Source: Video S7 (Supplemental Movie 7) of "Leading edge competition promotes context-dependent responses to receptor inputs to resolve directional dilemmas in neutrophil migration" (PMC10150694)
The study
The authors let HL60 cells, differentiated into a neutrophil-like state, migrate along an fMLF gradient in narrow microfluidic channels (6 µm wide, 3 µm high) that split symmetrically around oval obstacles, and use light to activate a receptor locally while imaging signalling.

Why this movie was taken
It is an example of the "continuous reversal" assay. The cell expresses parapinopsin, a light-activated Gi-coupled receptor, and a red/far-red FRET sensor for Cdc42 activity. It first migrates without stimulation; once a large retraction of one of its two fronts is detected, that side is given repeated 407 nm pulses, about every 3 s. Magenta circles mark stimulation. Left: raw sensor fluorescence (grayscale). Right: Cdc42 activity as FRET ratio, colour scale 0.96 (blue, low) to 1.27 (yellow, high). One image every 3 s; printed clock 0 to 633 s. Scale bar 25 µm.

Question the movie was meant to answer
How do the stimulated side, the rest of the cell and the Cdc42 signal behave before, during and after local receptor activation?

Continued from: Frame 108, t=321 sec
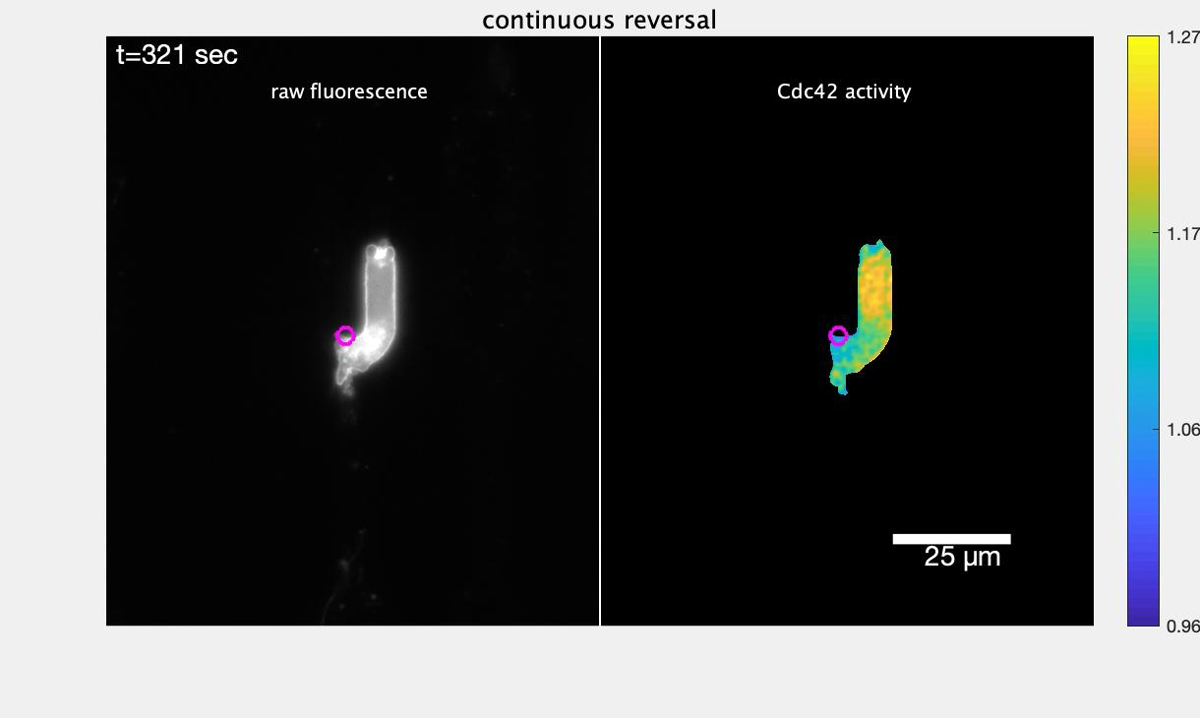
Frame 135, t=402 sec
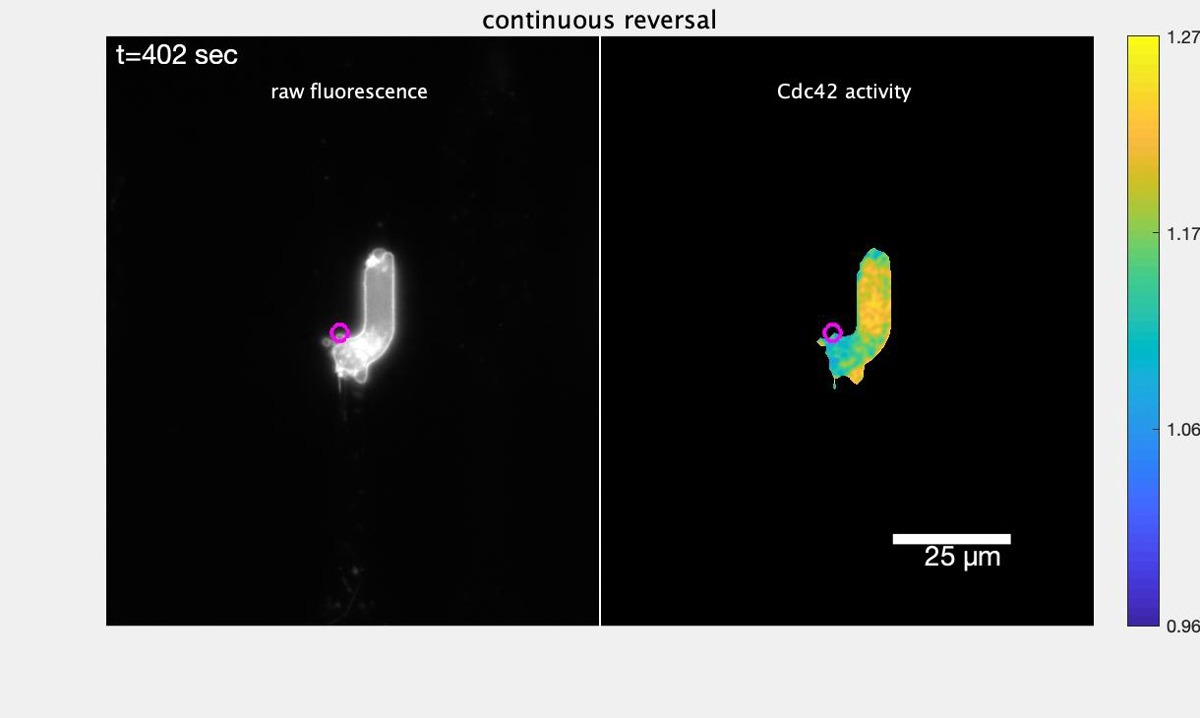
The cell is stuck between polarities: neither arm carries it anywhere, and the winning arm keeps a front-like Cdc42 signal that no longer produces advance. Over 81 s its end puts out small points that come and go, leaving it 1–2 µm further back, while the low cap persists, varying between about 1.11 and 1.17. This supports the idea that the end has lost front character, perhaps through local contraction. Behind the cap the ratio stays around 1.2, and the high zone now reaches further into the bend along its outer side, to about 1.17, so the front domain has come apart from the tip.

The stimulated stub has levelled off at about 1.12, clearly above its low of 1.06 at 177 s, but still below the old tail (about 1.13–1.14) and the shaft. It makes only short spikes into its branch, including one at 402 s. Repeated Gi activation has therefore not yet rebuilt a front there, although the difference between stub and shaft has shrunk from about 0.14 to 0.08. The old tail is absorbed into the body, and small high-ratio patches appear at its edge, the latest in a rounded bud. These may be blebs or brief front-like attempts, suggesting that the former rear is no longer firmly a rear.

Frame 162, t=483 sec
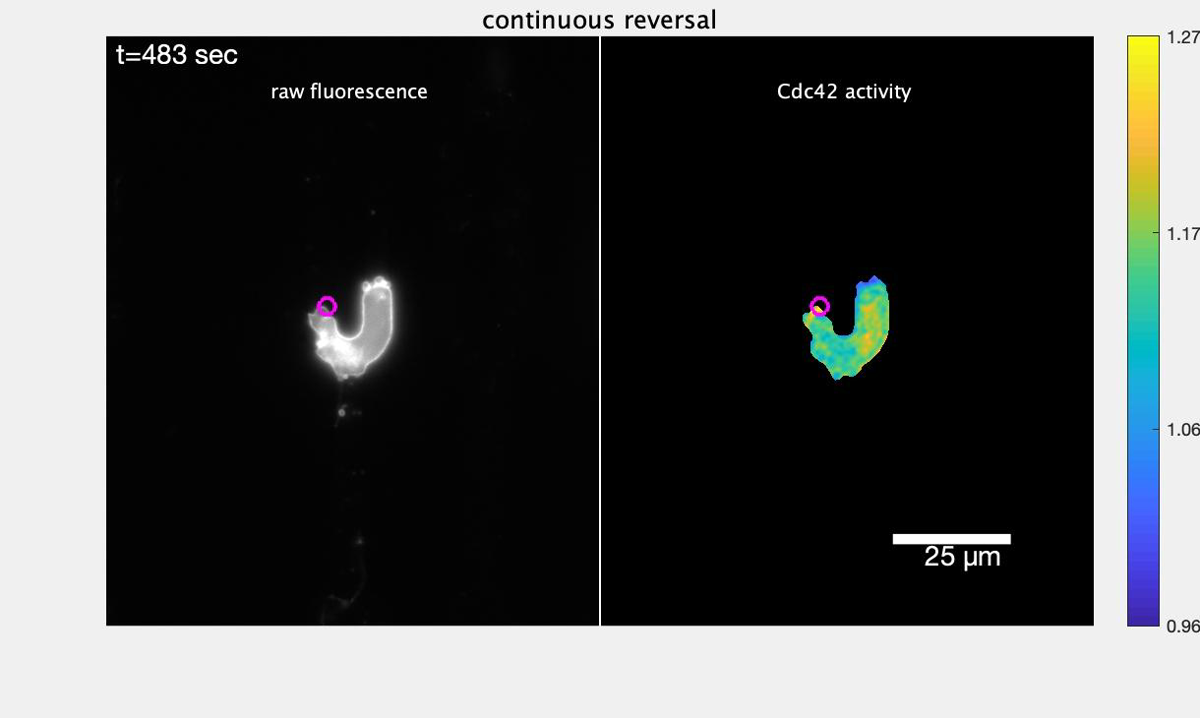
The cell's polarity is now reversing: the stimulated arm is regrowing while the former winner retracts. The winning arm loses its front signal first. Its low cap deepens from about 1.13 to below 1.1 between 414 and 429 s, and by 444 s its outer half has dropped from 1.2 to about 1.15, leaving the high Cdc42 zone at the bend. The stub makes a brief lobe at about 420–426 s that does not last. At 450 s a thin process pushes into its branch with raised Cdc42 activity at its tip; from 468 s broader high-ratio lobes form, and the tip reaches about 1.2 by 483 s, the first sustained front-like signal there. Over the interval the stub gains about 5 µm and the winner loses about 6 µm, roughly half of that in the last 15 s, restoring the U shape.

The old front therefore fades before the new one is built, although the stub's slow earlier rise came before this. Weakening of the winner may have freed shared activators or relaxed contraction in the stub. Other HL60 reversals run differently: Cdc42 rises at the stimulated rear almost at once and falls later at the old front (PMC8595366). The base stays put and rises only to about 1.15, so contents are probably shifting between arms. The earlier doubt about lost motility or responsiveness now looks unlikely.

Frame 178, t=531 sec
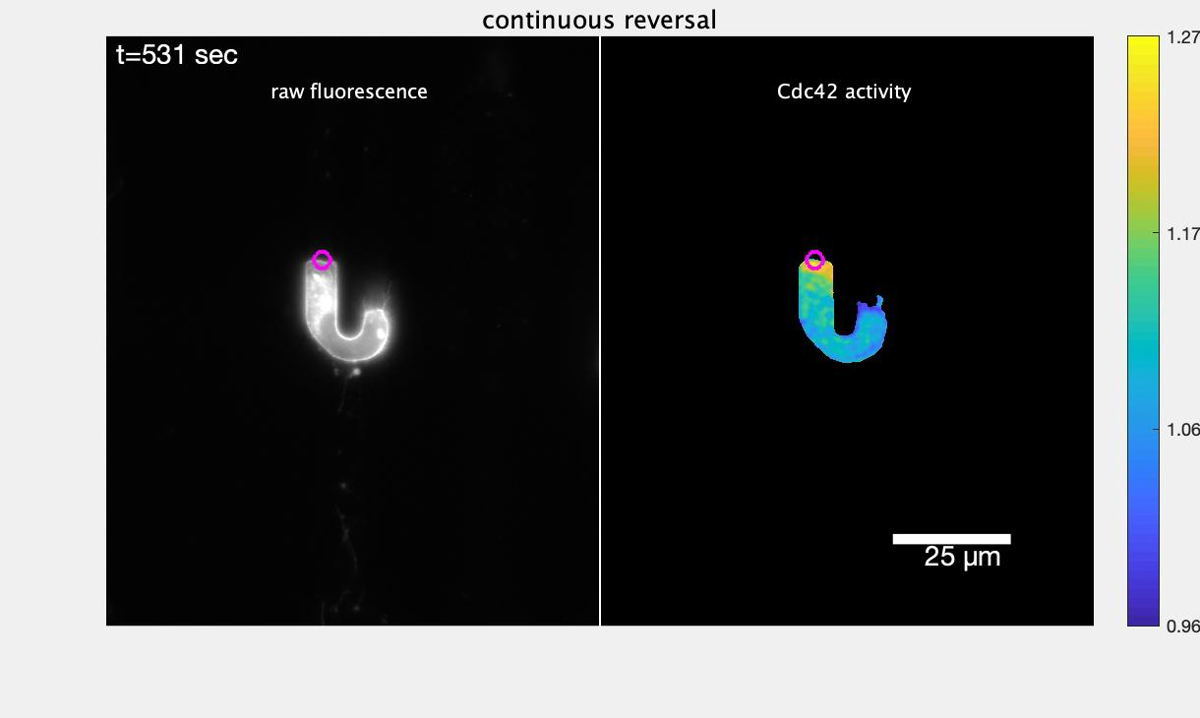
The cell has reversed: the stimulated arm is now its front and the former winner its rear. Until 498 s the stimulated tip mostly broadens to fill its branch. It then advances about 10 µm in 33 s, roughly 18 µm/min, close to the pace before the fork. The opposite arm withdraws about 6 µm, leaving fine streaks from its end that are probably retraction fibres, as at the original uropod. The lumpy old tail smooths into the base, which rises 3–4 µm, so contents are probably moving into the new front.

Cdc42 activity first occupies two zones, at the stimulated tip and the old zone at the bend, through 504 s. The bend then declines steadily over about 24 s, from 1.17 to 1.08, while the stimulated end holds near 1.19; by 531 s one gradient runs from about 1.2 at the new tip to 1.0 at the old one. The cell's mean ratio falls too, from 1.17 to 1.10, ending its long elevation, so the old zone is shut down rather than handed over. This refines the earlier order: the old tip weakened first, but the remaining Cdc42 zone disappeared only as the new front set off, consistent with long-range inhibition from a moving front, such as tension, or winner-take-all competition.

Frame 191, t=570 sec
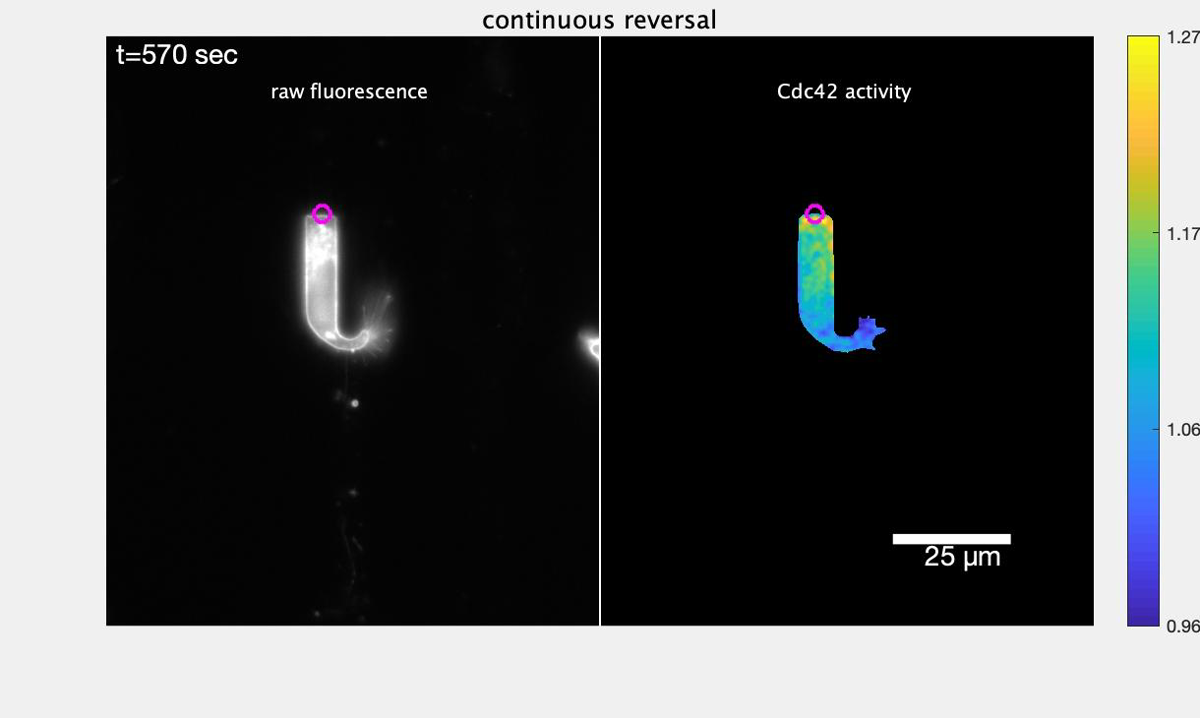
The cell has consolidated its reversal and is carrying its body around the bend behind the new front. The stimulated tip advances nearly 10 µm in 39 s, about 15 µm/min, with no switching of sites, and keeps a blunt edge that fills the branch. A smooth grey internal region, perhaps the nucleus, moves from the bend into this arm, and a bright membrane spot travels from the old winning arm through the bend. These movements directly support the earlier idea that contents shift between arms.

The former winner is now a working rear: it thins to a neck of about 3 µm and ends in a fan of fibres still held in its branch, probably by adhesion resisting myosin-driven contraction. Cdc42 activity is about 1.2 or higher at the new tip, stays near 1.15 well behind it, and falls to about 1.0–1.05 at this rear.

One stable gradient has therefore been rebuilt in the opposite direction. Because stimulation continues, the frames cannot show whether the new polarity is self-sustaining.

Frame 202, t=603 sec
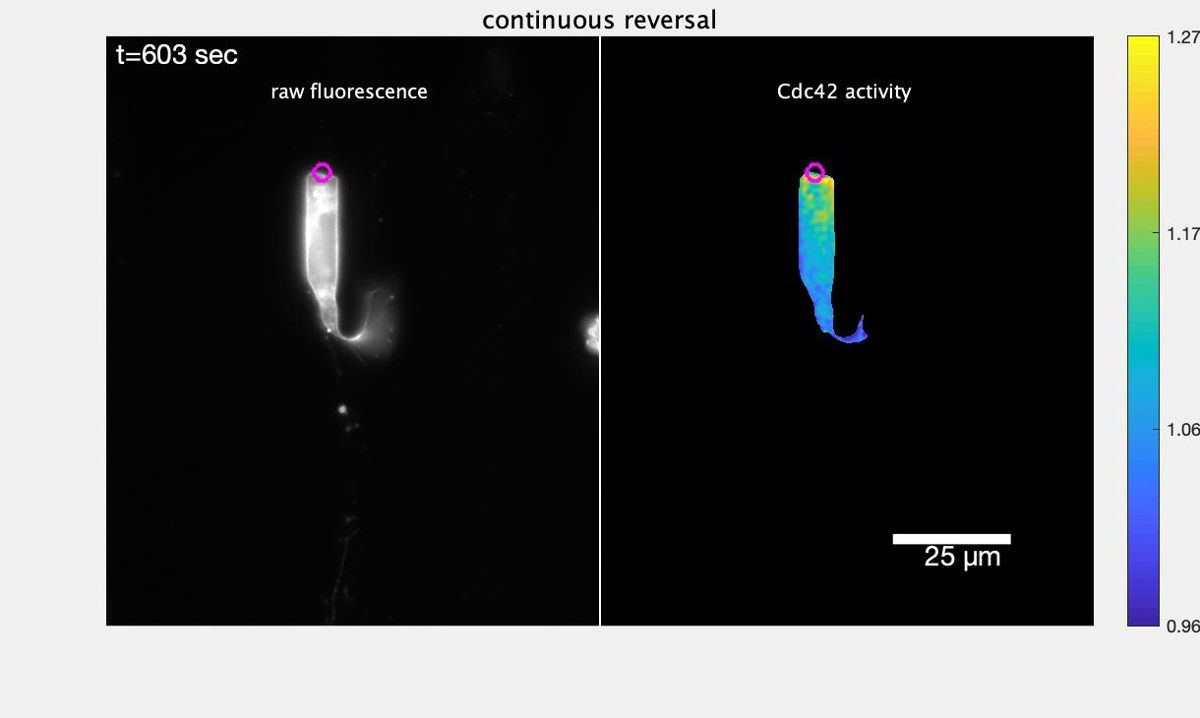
The cell now moves as a single-fronted cell again, pulling its body out of the bend and drawing the former winning arm into a uropod-like tail. The stimulated tip gains about 9 µm in 33 s, near 16 µm/min, and the smooth internal region, perhaps the nucleus, keeps pace. Behind it, the body tapers progressively and the curved arm empties to a strand roughly 1–2 µm wide. The fan of fibres beyond stays almost fixed in its branch, so adhesion there probably resists while myosin II squeezes contents forward. The strand is stretching under load and has not yet released.

Cdc42 activity remains about 1.2 at the new tip, but the zone above 1.13 shortens from most of the straight arm to roughly the leading 10 µm, with the mid-body near 1.1 and the tail near 1.0. The front domain is not a copy of the one before the fork: the ratio stays above 1.2 for only a micrometre or two, against about 7 µm at the start, perhaps because rear inhibition spreads forward or because the light-driven input is confined to the tip. Stimulation continues, so self-maintenance remains untested.

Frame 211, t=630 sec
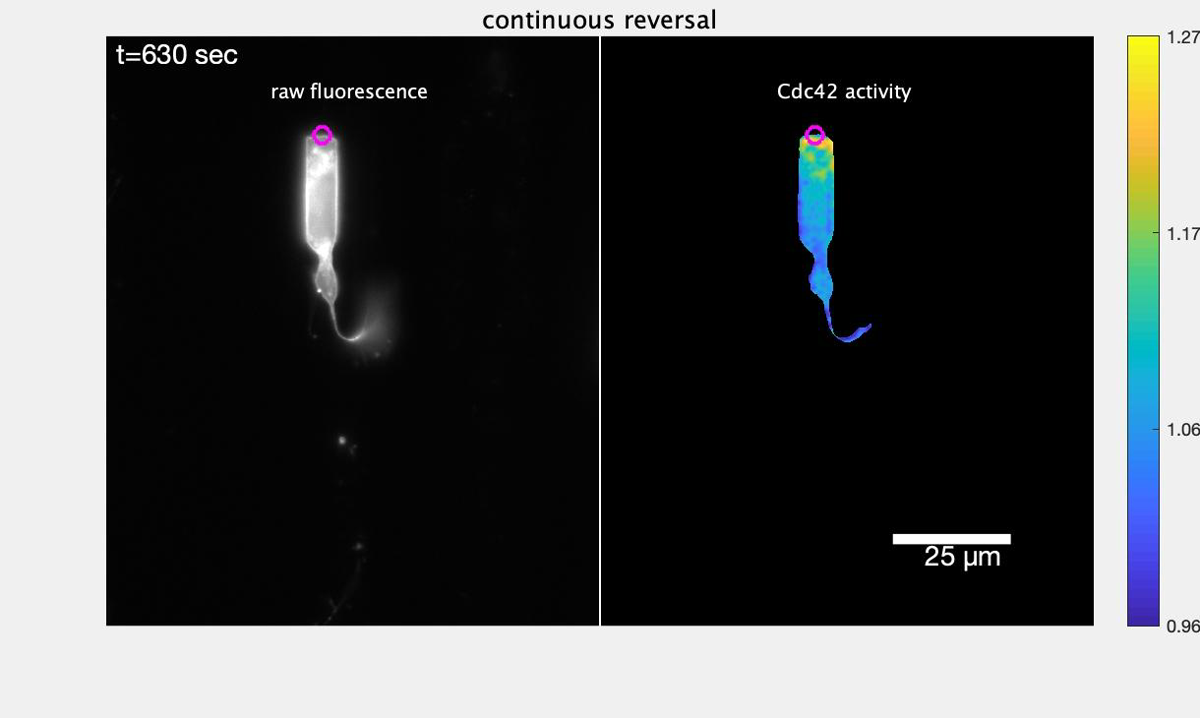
The cell again has the outline it had before the fork, in the branch it first abandoned: a broad front, a tapering body and a knob-like uropod trailing a stuck fibre. Its interior has not been turned round, however. At 0 s the smooth grey region, probably the nucleus, lay ahead of bright internal membranes; now those membranes lie just behind the tip and the smooth region follows them. The new front was thus set up without restoring the usual order, since in other HL60 cells in these channels the labelled nucleus rides ahead of the microtubule-rich part. The stimulated tip gains about 8 µm in 27 s, near 18 µm/min, and the body behind it keeps pace, so the rear of the main body is following rather than just being stretched.

Behind the smooth region, the body pinches to a neck of about 3 µm, leaving a 5 µm bulb. Myosin II contraction probably squeezes contents forward there, though drag on the tail could shape it too. The fan of fibres stays put, so the link from the bulb lengthens into a thin strand that has not broken.

Cdc42 activity is about 1.2 at the very tip, about 1.14 within 3 µm, below 1.1 in mid-body, and lower at the neck and tail. Local Gi input thus accompanied a delayed reversal of signalling and movement; whether it would persist without light is untested.

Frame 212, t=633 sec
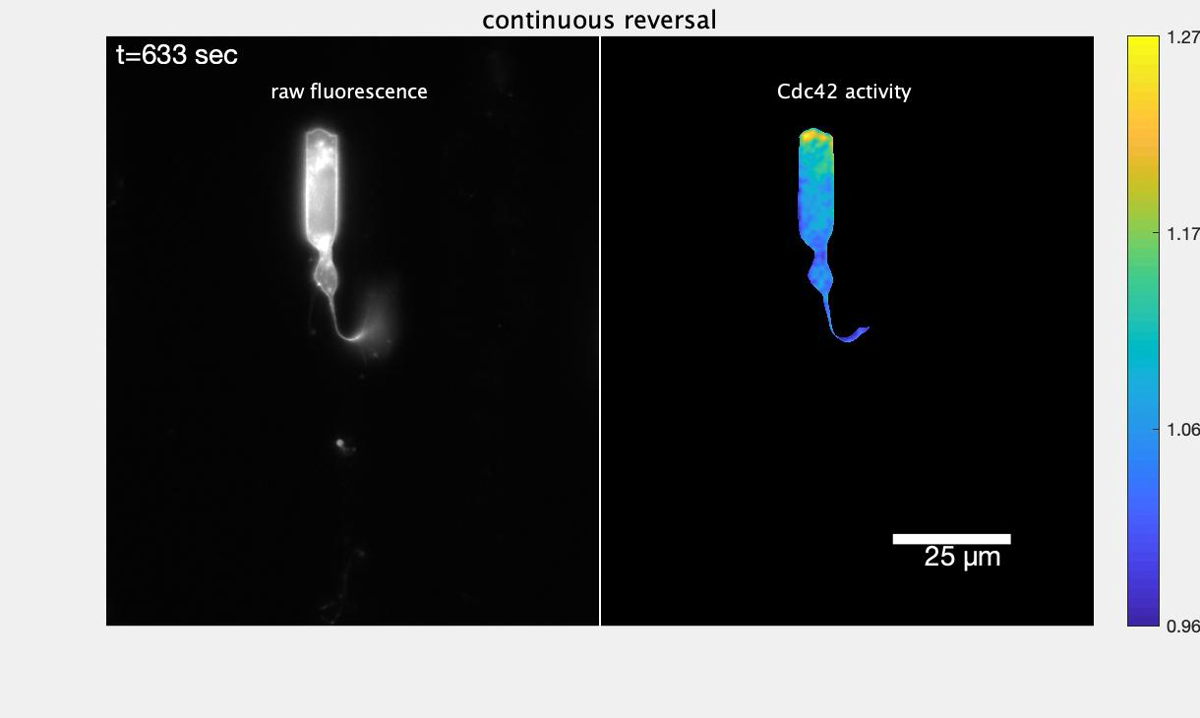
The cell ends the movie as a persistent single-fronted migrator, little changed over 3 s. Its tip pushes forward about 1 µm, mostly as a low central bulge, while the neck and uropod-like bulb follow by nearly as much. The far end of the tail stays fixed, so its connecting strand is still stretching unbroken. Cdc42 activity remains about 1.2 at the tip and low in the tail; the patchier signal just behind the tip is within frame-to-frame variation.

No stimulation mark appears on this last frame, but 3 s is too short to test whether the new polarity persists without light.

Across the movie, the stimulated arm made no lasting protrusion for about five minutes. Its Cdc42 activity crept up from 1.06 to 1.12 along with the rest of the cell's rear half, and it regrew only after its rival's tip had lost Cdc42 activity. This fits local Gi input biasing a competition in a gradually depolarizing cell rather than instantly imposing a front, although one cell without an unstimulated control cannot exclude a spontaneous reversal.

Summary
A neutrophil keeps one front by making regions of Cdc42 activity compete, while a contractile rear (presumably RhoA–myosin, not imaged here) pulls up the body. This cell started with one Cdc42-rich front and a uropod (0 s). It reached the fork by 81 s and had two nearly equal fronts at 102 s. One arm lost Cdc42 activity from 111–126 s, stalled by 132 s and retracted, with stimulation from 141 s. The winning arm slowed, and the cell was nearly stalled through 240–402 s. Meanwhile Cdc42 activity rose across its rear half (mean ratio 1.14 to about 1.18), flattening the gradient. The winner's tip thinned to a low-Cdc42 end by 282 s, and its outer half had dropped to about 1.15 by 444 s. The stimulated stub began to regrow at 450 s and reached about 1.2 at its tip by 483 s. The bend's Cdc42 zone faded over 504–528 s as the new front set off. By 531 s the cell had reversed, and by 603 s it was single-fronted. Its rebuilt Cdc42 peak is narrower than at 0 s, and its bright internal membranes now lie ahead of the probable nucleus instead of behind it.

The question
The movie answers this partly. The description is clear. Before stimulation, Cdc42 activity divides between two fronts (102 s) and falls in one arm before it retracts (111–141 s). During stimulation, the marked arm at first goes on retracting and its ratio falls to 1.06 (177 s). It then creeps up to 1.12 by 321–402 s, in parallel with the unstimulated tail and bend, without a lasting protrusion. The opposite arm stalls and loses its tip signal, the stub regrows as its rival retracts (450–483 s), and one reversed gradient forms (531 s). The "after" is essentially missing, because only the last frame, at 633 s, lacks a mark. Cause is also unproven: one cell without an unstimulated control could have reversed spontaneously.

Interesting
First, Cdc42 activity separates from protrusion. From 321 to 402 s the winning arm's shaft stays near 1.2 while its end is low and does not advance. Active Cdc42 may be insufficient without actin assembly at the tip, or the arm may be held back mechanically. In other HL60 reversals too, the edge with more Cdc42 activity is not necessarily the driving front (PMC8595366). I am confident of the observation, less of the cause. Imaging actin and myosin alongside the sensor would test this.

Second, the stub builds no front for about five minutes, but the cell slowly depolarizes: the stub-to-shaft difference shrinks from about 0.14 to 0.08. In straight channels, myosin II makes strong rears refractory to receptor input, and weakly polarized cells reverse (PMC8595366). Accumulating Gi signal may therefore have weakened this rear, or the snagged cell may have lost polarity by itself; receptor desensitization or weak light delivery could add to the delay. The rise is not simple sensor drift, since the mean returns to 1.10 after reversal. My confidence is moderate. Vary pulse timing, inhibit ROCK, image Gβγ or PIP3 at the stub, and compare stalled cells without light.

Third, low Cdc42 at a tip preceded retraction in both arms (111–126 s; from about 261 s), so it may predict losing. My confidence is low to moderate, since edge ratios are noisy and the winner's tip had dipped to about 1.17 near 160–180 s and recovered. Measure the lag in many unstimulated cells, with a RhoA sensor.

